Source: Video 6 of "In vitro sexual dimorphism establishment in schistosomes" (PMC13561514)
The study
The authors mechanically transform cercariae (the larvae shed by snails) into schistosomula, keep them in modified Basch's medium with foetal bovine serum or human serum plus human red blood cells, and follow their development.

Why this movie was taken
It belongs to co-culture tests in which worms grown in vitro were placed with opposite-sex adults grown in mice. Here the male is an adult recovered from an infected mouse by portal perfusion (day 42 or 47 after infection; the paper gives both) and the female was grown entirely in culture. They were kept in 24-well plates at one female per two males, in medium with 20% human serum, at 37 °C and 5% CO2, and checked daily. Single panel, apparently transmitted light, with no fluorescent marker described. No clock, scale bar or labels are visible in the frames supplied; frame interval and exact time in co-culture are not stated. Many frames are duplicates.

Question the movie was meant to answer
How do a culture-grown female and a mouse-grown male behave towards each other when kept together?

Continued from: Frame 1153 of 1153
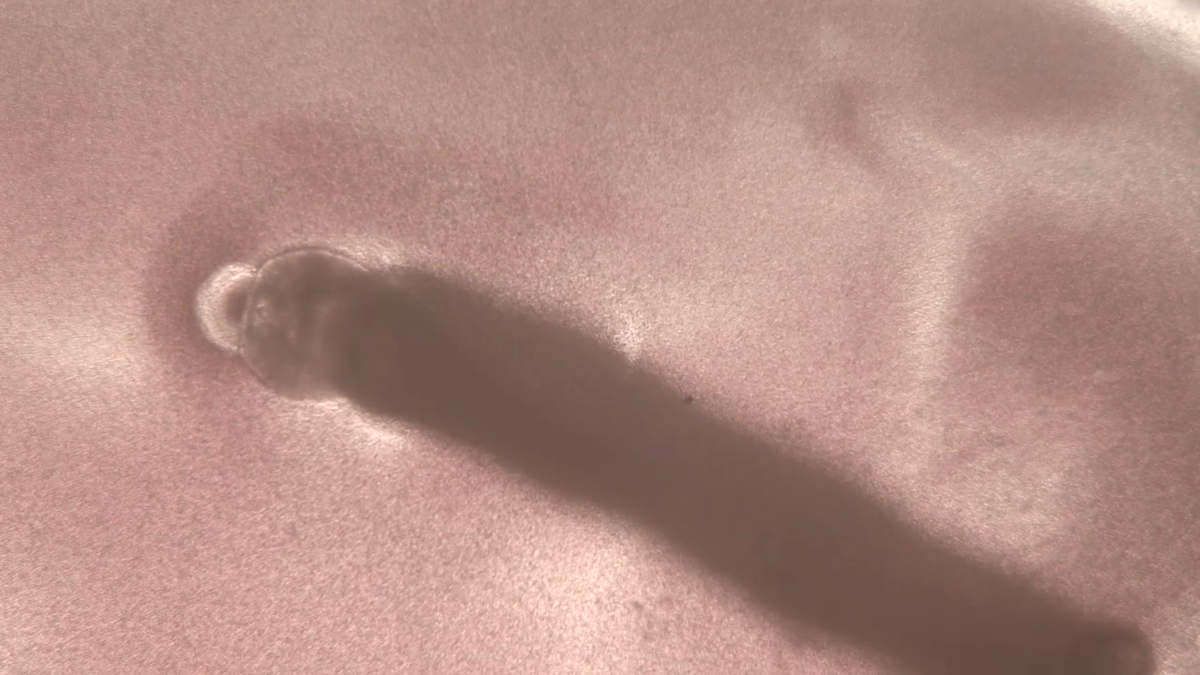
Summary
A male schistosome moves by shortening longitudinal body-wall muscles on one side while circular muscles lengthen it and suckers provide grip. Here one stout, opaque worm, probably the mouse-grown male, holds its front end nearly fixed on the probable red-cell layer and swings the rest of its body around it. Beside his neck a second, slimmer front end, probably the female's, is active until he curls. It slides out by frame 31, shows a small cup with a darker centre near 75, passes under his neck and pokes out on the far side near 120. It comes back out by 160, reaches out and withdraws repeatedly to 256, rises again near 305, and disappears by 327. His trunk sweeps aside by 58, starts back before 256, curls into a deep U by 364 and unfolds by 415. Afterwards the female stays out of sight, and the male's oral sucker pushes out by 781, draws back by 925 and opens into a cup by 1069. His neck, held until about 1021, then shifts forward. Loops and rings on the layer stayed behind or dispersed, so they were probably disturbed red cells. Real time is unknown.

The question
The movie partly answers the question: a second, smaller worm stays in close contact with the large one, most likely the culture-grown female held at the front of the male's canal. The slender front end bears its own small cup (73–79, and again at 197–241), about a third as wide as the male's oral sucker, so it is not his ventral sucker and not a second mouse-grown male. It moves on its own schedule while its base stays at his neck, and it crosses beneath him from one side to the other. In the paper's movie of a pair grown in culture and described as in copula, a female's front end sticks out of the male's canal beside his ventral sucker in the same way. What is not shown is her hind body inside the canal, how pairing began, or whether she is still held after 327. The sexes are inferred from size and the experiment's design, and one movie cannot say how often such pairs form.

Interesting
The female's front end keeps exploring while she is apparently held. It lengthens, bends and turns its cup about, even when the male's trunk is nearly still, and leaves a print in the layer. I am confident that this is a separate, self-moving body part with a cup, and fairly confident that it is the female. Pre-labelling her with a vital dye would settle her identity and show how much of her lies in the canal.

The front end of the male holds its place through whips, a deep curl and head contractions, then shifts after 1021 as a pale lobe, about as wide as his oral sucker, appears in front of the neck. This could be the ventral sucker letting go while the oral sucker takes over. I am confident of the long fixed pivot and the late shift, less so of which sucker holds. Side-view imaging would identify the anchor.

The male's oral sucker pushes out repeatedly, and the layer darkens ahead of it (781, 1069), fading between (925). This could be feeding, probing or attachment. I am fairly sure of the pushing, but not of ingestion. Fluorescently labelled red cells, later sought in the gut, would separate these.

